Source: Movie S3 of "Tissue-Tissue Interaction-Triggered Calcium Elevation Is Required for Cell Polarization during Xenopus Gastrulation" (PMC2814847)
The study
The authors culture pieces of Xenopus laevis embryo side by side on fibronectin-coated glass and study intracellular calcium and cell polarity where two tissues meet. Animal caps given a high dose of nodal mRNA serve as chordamesoderm; the neighbouring explant can be ectoderm (normal animal cap) or lateral mesoderm (low nodal dose).

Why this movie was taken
It is the drug-treated condition of a microtubule assay. Chordamesoderm was pre-treated with thapsigargin, which blocks calcium uptake into the endoplasmic reticulum and eventually empties the stores. EB3-GFP (green) is a microtubule-binding protein used to follow microtubule growth and its direction. Red outlines the cells and is probably membrane-RFP, as elsewhere in the paper; the caption does not say. The green-labelled cells, mostly on the right, should be chordamesoderm, and the red-only cells on the left probably the neighbouring explant, whose type is not stated. Single panel; frame interval and scale are not given.

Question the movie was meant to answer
In which directions do the EB3-GFP signals move in treated chordamesoderm cells near the boundary, and is there any common direction?

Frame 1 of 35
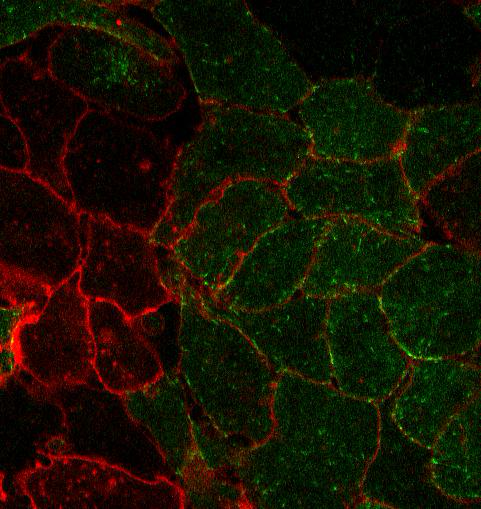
Two explanted tissues meet here. Chordamesoderm cells carrying EB3-GFP adjoin cells that show only the outline marker, probably the neighbouring explant. In the embryo, chordamesoderm cells polarise, elongate and intercalate to narrow and lengthen the body axis, and microtubules can support such polarity by directing transport and signals to one side of a cell. EB3 binds the stabilising cap at growing plus ends and leaves when growth stops, so each moving comet reports one microtubule's growth and direction. Thapsigargin blocks the SERCA pump, so ER stores leak empty. The experiment asks whether microtubules near the boundary still share a growth direction when store calcium is disturbed.

The treated cells are intact and still in contact, with continuous membranes and only a few gaps, mainly along the tissue interface. EB3 forms many small dots and short streaks throughout their cytoplasm and along some cell edges, so the plus ends are probably still growing and store depletion has not abolished EB3 binding. One labelled cell among the unlabelled ones has a central cluster, possibly around a microtubule-organising centre. The streaks show no obvious shared orientation, but one frame cannot give their direction of travel. Cell shapes vary from rounded to moderately elongated.

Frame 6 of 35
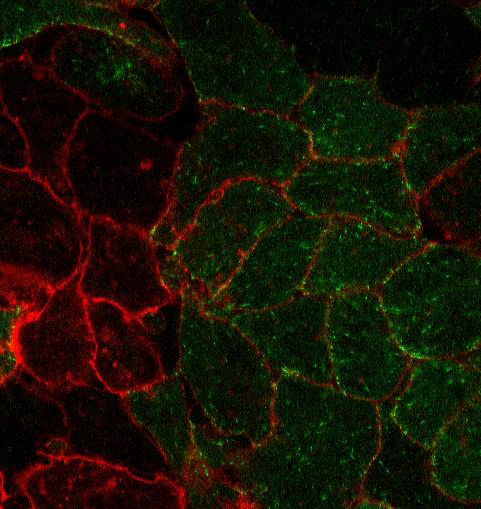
Microtubule plus ends keep growing in the treated chordamesoderm. EB3 comets advance along short, fairly straight paths while the cell outlines barely move, so this is growth inside cells, not cells carrying their microtubules along. This strengthens the earlier inference that growth continues despite thapsigargin, although the movie does not measure how empty the stores are.

Many comets can be followed for several frames, so their direction is readable. About 65 of 90 head toward the boundary side, but cells differ. One cell whose tip reaches the interface sends nearly all its ends that way (6 of 7), while a cell deeper in the tissue splits them evenly. Cells cut by the far edge of the field show only their boundary-facing part, which probably inflates the total.

The central cluster in the labelled cell among the unlabelled ones persists, with short streaks around it, which supports a microtubule-organising centre sending ends outward. No such focus shows in the chordamesoderm cells in this plane. EB3 also remains concentrated along some cell edges, notably one rounded cell's margin, where ends reach or run along the cortex. A small gap where three chordamesoderm cells meet nearly closes.

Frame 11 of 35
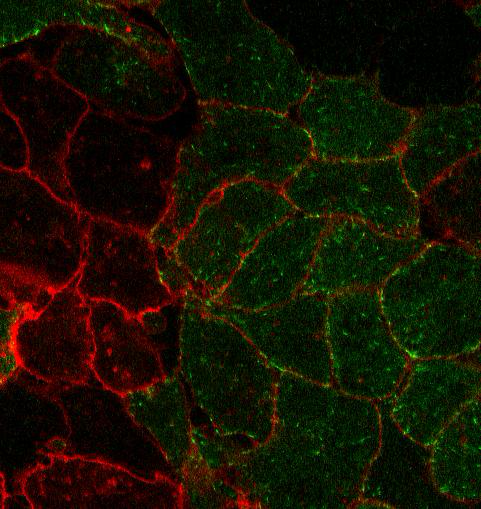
The chordamesoderm keeps renewing its growing ends, and neighbouring cells now clearly follow different rules. In two adjoining cells whose tips meet the interface, every comet that can be followed heads toward the boundary side (17 of 17). Two other cells touching the boundary divide theirs about equally, 7 of 14, because ends run outward to both sides of the cell. Being beside the boundary therefore does not by itself give a cell a common growth direction. Across the chordamesoderm, 87 of 122 comets go toward the boundary side. Because the cells barely move or change shape, this is internal remodelling.

At the interface, small EB3-containing profiles remain wedged against the unlabelled cells, with flickering signal along the contacting edge. They are probably sections through chordamesoderm protrusions that growing ends enter, which need not mean the whole array points toward the boundary.

The focus in the isolated labelled cell persists but looks weaker and looser by the end. Its organising centre may be sending out fewer ends, though a slight focus shift would look the same. The gap between three chordamesoderm cells closes, then starts to reopen.

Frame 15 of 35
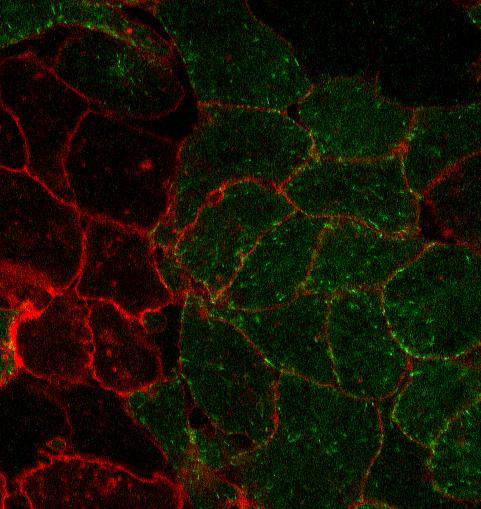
The microtubule arrays stay in the same dynamic state. The two adjoining cells whose tips meet the interface still grow almost all their ends toward the boundary side (10 of 11 comets), whereas two other cells touching the boundary send theirs outward both ways (9 of 14). On one chordamesoderm contact a bright EB3 streak has formed near the junction farther from the interface and begins to advance along the contact toward the interface, so plus ends are also growing along the cortex.

The isolated labelled cell again shows a compact EB3 focus with short streaks radiating from it. That weakens my suggestion that its organising centre might be sending out fewer ends; the loosening was probably a fluctuation or a small focus shift. The cell's overall EB3 signal is lower than at the start, though, while the chordamesoderm's is not, so it may be drifting through the plane. Its identity is uncertain and it cannot stand in for the chordamesoderm.

Among the unlabelled cells, one contact that showed two separated membranes now looks closer to a single line, probably local closing of a narrow gap, though slight movement through the plane could look similar. The next contact turns wavy and puts out short spurs.

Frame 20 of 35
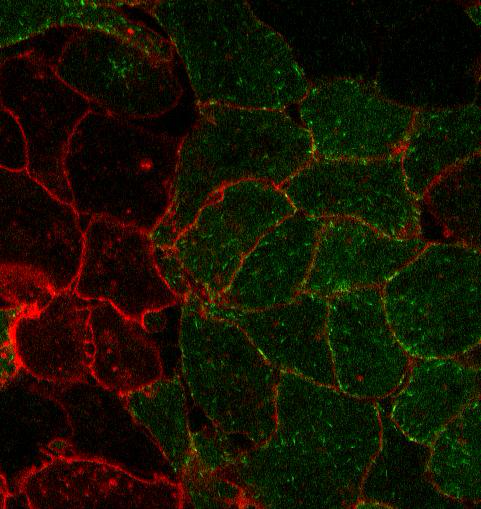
Growing ends keep turning over in the treated chordamesoderm, with direction set cell by cell. The two adjoining cells with tips at the interface grow 19 of 20 followed ends toward the boundary side. A cell deeper in the tissue does the reverse, sending 5 of 7 away, and two cells touching the boundary remain mixed (5 of 10).

EB3 also travels along cell contacts. The bright streak on one chordamesoderm contact moves steadily toward the interface, somewhat more slowly than the comets in the cytoplasm. One end, or a small group growing together, is probably following the cortex. The patch on the rounded cell's margin instead stays in place, while other comets run along the margin toward it, so it probably marks a site where ends arrive and linger. In a boundary cell, EB3 briefly traces a hooked arc beside the contact, as if ends were deflected along it.

The membranes remodel on a small scale. A round membrane-bounded profile between two chordamesoderm cells near the interface narrows, while one contact between unlabelled cells goes from a wavy line to a ladder of small loops. These may be pockets or protrusions closing and opening, or passing through the plane. The isolated cell keeps its EB3 focus.

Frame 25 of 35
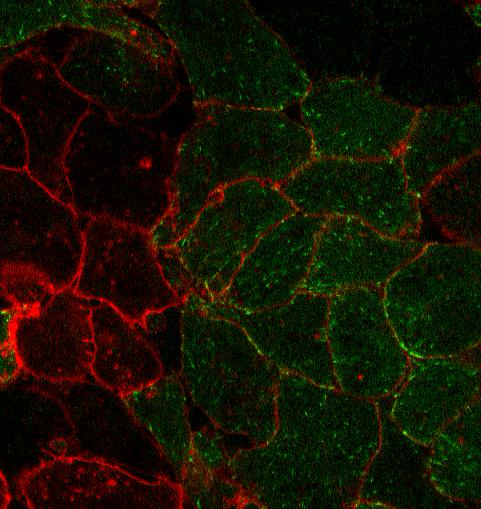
The treated chordamesoderm keeps renewing its ends, and order stays local. In the cell whose tip reaches the interface, roughly parallel EB3 streaks advance along the cell toward that tip (10 of 10 comets), and its neighbour on the boundary does the same (6 of 6). A cell deeper in the tissue again sends most of its ends away (13 of 15), so the tissue has no single direction. The streak on the chordamesoderm contact lengthens and keeps advancing toward the interface.

The isolated labelled cell's EB3 focus loosens again: it is compact at first, weakens over the next frames, and ends as scattered dots. The signal in the rest of that cell holds steady over these frames. Fewer ends leaving the organising centre, or the centre itself leaving the plane, would both fit.

The contact between two unlabelled cells remodels further. Its closed membrane loops give way to short spurs projecting into one cell, probably as folds or small pockets between the membranes open, flatten or tilt through the plane. Near the interface, a thin membrane line delimits a small profile at one chordamesoderm cell's tip, perhaps a neighbour's protrusion or fold. The gap between three chordamesoderm cells has widened again. Overall cell packing is unchanged.

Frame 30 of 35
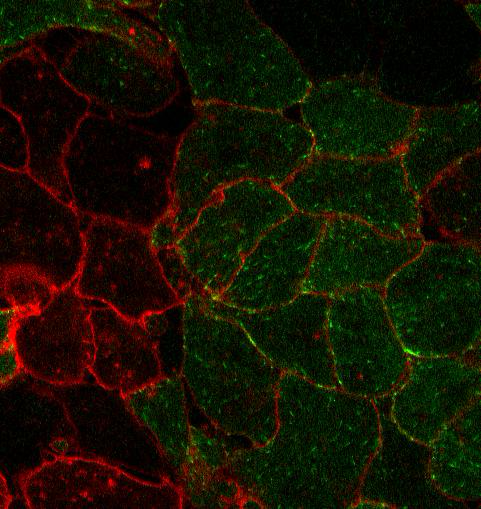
The chordamesoderm keeps renewing its growing ends with the same cell-by-cell pattern. In the near-boundary cell with parallel streaks and its neighbour at the interface, all 17 followed comets travel toward the boundary side. Parallel growth in one direction over repeated rounds suggests that new ends follow existing tracks or a polarised array. Two cells touching the boundary still send ends both ways, and only 5 of 14 go toward it, so this polarity is real but not shared by all cells at the interface. The bright EB3 streak on one chordamesoderm contact keeps advancing toward the interface, and the patch on the rounded cell's margin persists. In the isolated cell no compact focus clearly re-forms.

The clearest change is in an unlabelled cell beside the interface gap: its tapered end becomes blunter and meets the gap along a steeper edge. Cortical relaxation or a bleb-like protrusion could do this, as could drift through the plane. The spurs on this cell's other contact shrink to stubs. The thin membrane line across the chordamesoderm cell's tip remains, so that profile is a lasting feature rather than a brief fold.

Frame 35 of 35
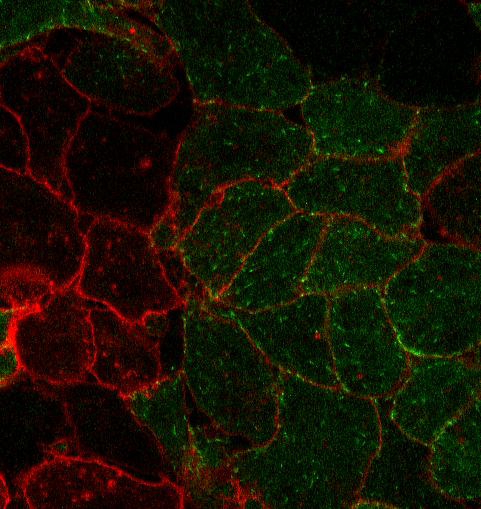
The treated chordamesoderm ends the movie with plus ends still growing and no direction shared by all its cells. The cell with parallel streaks and its boundary neighbour send 26 of 27 followed comets toward the boundary side. Two other boundary cells remain mixed (6 of 11): their ends spread outward, toward the boundary on the near side and away from it on the far side. Across the chordamesoderm, 101 of 126 go toward the boundary side, a total inflated by cells cut by the field edge.

The EB3 streak on one chordamesoderm contact runs on to the interface end and dims there, leaving a thin line. Its ends probably stopped or left the path on arriving. The patch on the rounded cell's margin spreads into a longer arc. A small membrane spur between two boundary cells flattens, and the gap between three chordamesoderm cells is at its widest.

In the isolated cell, central dots gather loosely, then disperse. Its EB3 has fallen by about half since the start while the chordamesoderm's has not, which favours drift out of the plane over lost output alone.

Microtubule growth thus persists under thapsigargin with mixed cell directions. Showing that the drug changed them needs untreated explants.

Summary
Growing microtubule plus ends bind EB3 at their stabilising cap and lose it when growth stops, so moving EB3 comets report growth and its direction. Thapsigargin blocks SERCA and should empty ER calcium stores, although store content is not shown here. The frame interval is not given, so times are frame numbers.

From frame 1 to 35, the treated chordamesoderm keeps growing plus ends throughout the cytoplasm while cell packing barely changes. Growth therefore persists under the drug. Comets can be followed, and direction differs from cell to cell. In several cells, some at the boundary, ends run outward to all sides. In others they run mainly one way throughout the movie, most strongly in two adjoining cells whose tips meet the interface.

EB3 also moves at the cortex: a bright streak forms at one contact around frames 10 to 13, travels toward the interface and dims there by 35. An isolated labelled cell shows a central focus at frame 1 that loosens by 11, is compact again at 15 to 20 and has scattered by 25, while the whole cell dims. Membranes between two unlabelled cells form loops at frame 20, spurs at 25 and stubs by 35. A gap where three chordamesoderm cells meet closes by about frame 7 and then widens to the end.

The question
No single direction is shared by all treated chordamesoderm cells near the boundary. Three boundary cells are mixed (23 of 48, 24 of 41 and 38 of 56 comets toward the boundary side). In the first two, most ends in the near half grow toward the boundary and most in the far half away from it, an outward pattern. Two cells at or near the interface are strongly biased toward the boundary side (49 of 53 and 65 of 67). One deeper cell is biased away (16 of 63 toward), and a narrow boundary cell grows its ends mostly along its own oblique long axis.

Direction is not random overall: 555 of 763 comets go toward the boundary side. Part of this comes from cells cut by the far edge of the field, but whole cells alone still give 342 of 490. In earlier work from this group, EB3 in untreated nodal-expressing caps beside ectoderm moved toward the boundary with a strong bias, and caps cultured alone showed none (PMC2223072). The mixed boundary cells here would fit a partial loss of that bias. Without an untreated control and a stated neighbour tissue, the movie cannot show that thapsigargin caused it.

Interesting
1. Neighbouring boundary cells differ: two grow ends one way, others grow them outward all round (frames 1 to 35). Residual polarity in some cells, or a plane cutting each array differently, could explain it. I am confident of the difference, not of its cause. Z-stacks with calcium imaging in the same cells, with and without the drug, would test this.

2. An EB3 streak travels along one contact toward the interface (frames 10 to 35), more slowly than most cytoplasmic comets. One end or a small group may be growing along the cortex. The movement is clear; the number of microtubules is not. Faster imaging with a lattice marker and a junction marker would resolve it.

3. The isolated labelled cell's EB3 focus loosens, re-forms and scatters (frames 1, 11, 20, 25) as its whole signal falls by about half and the chordamesoderm's does not. Drift through the plane probably contributes, though its organising centre may also vary its output. Z-stacks with a centrosome marker would separate these.

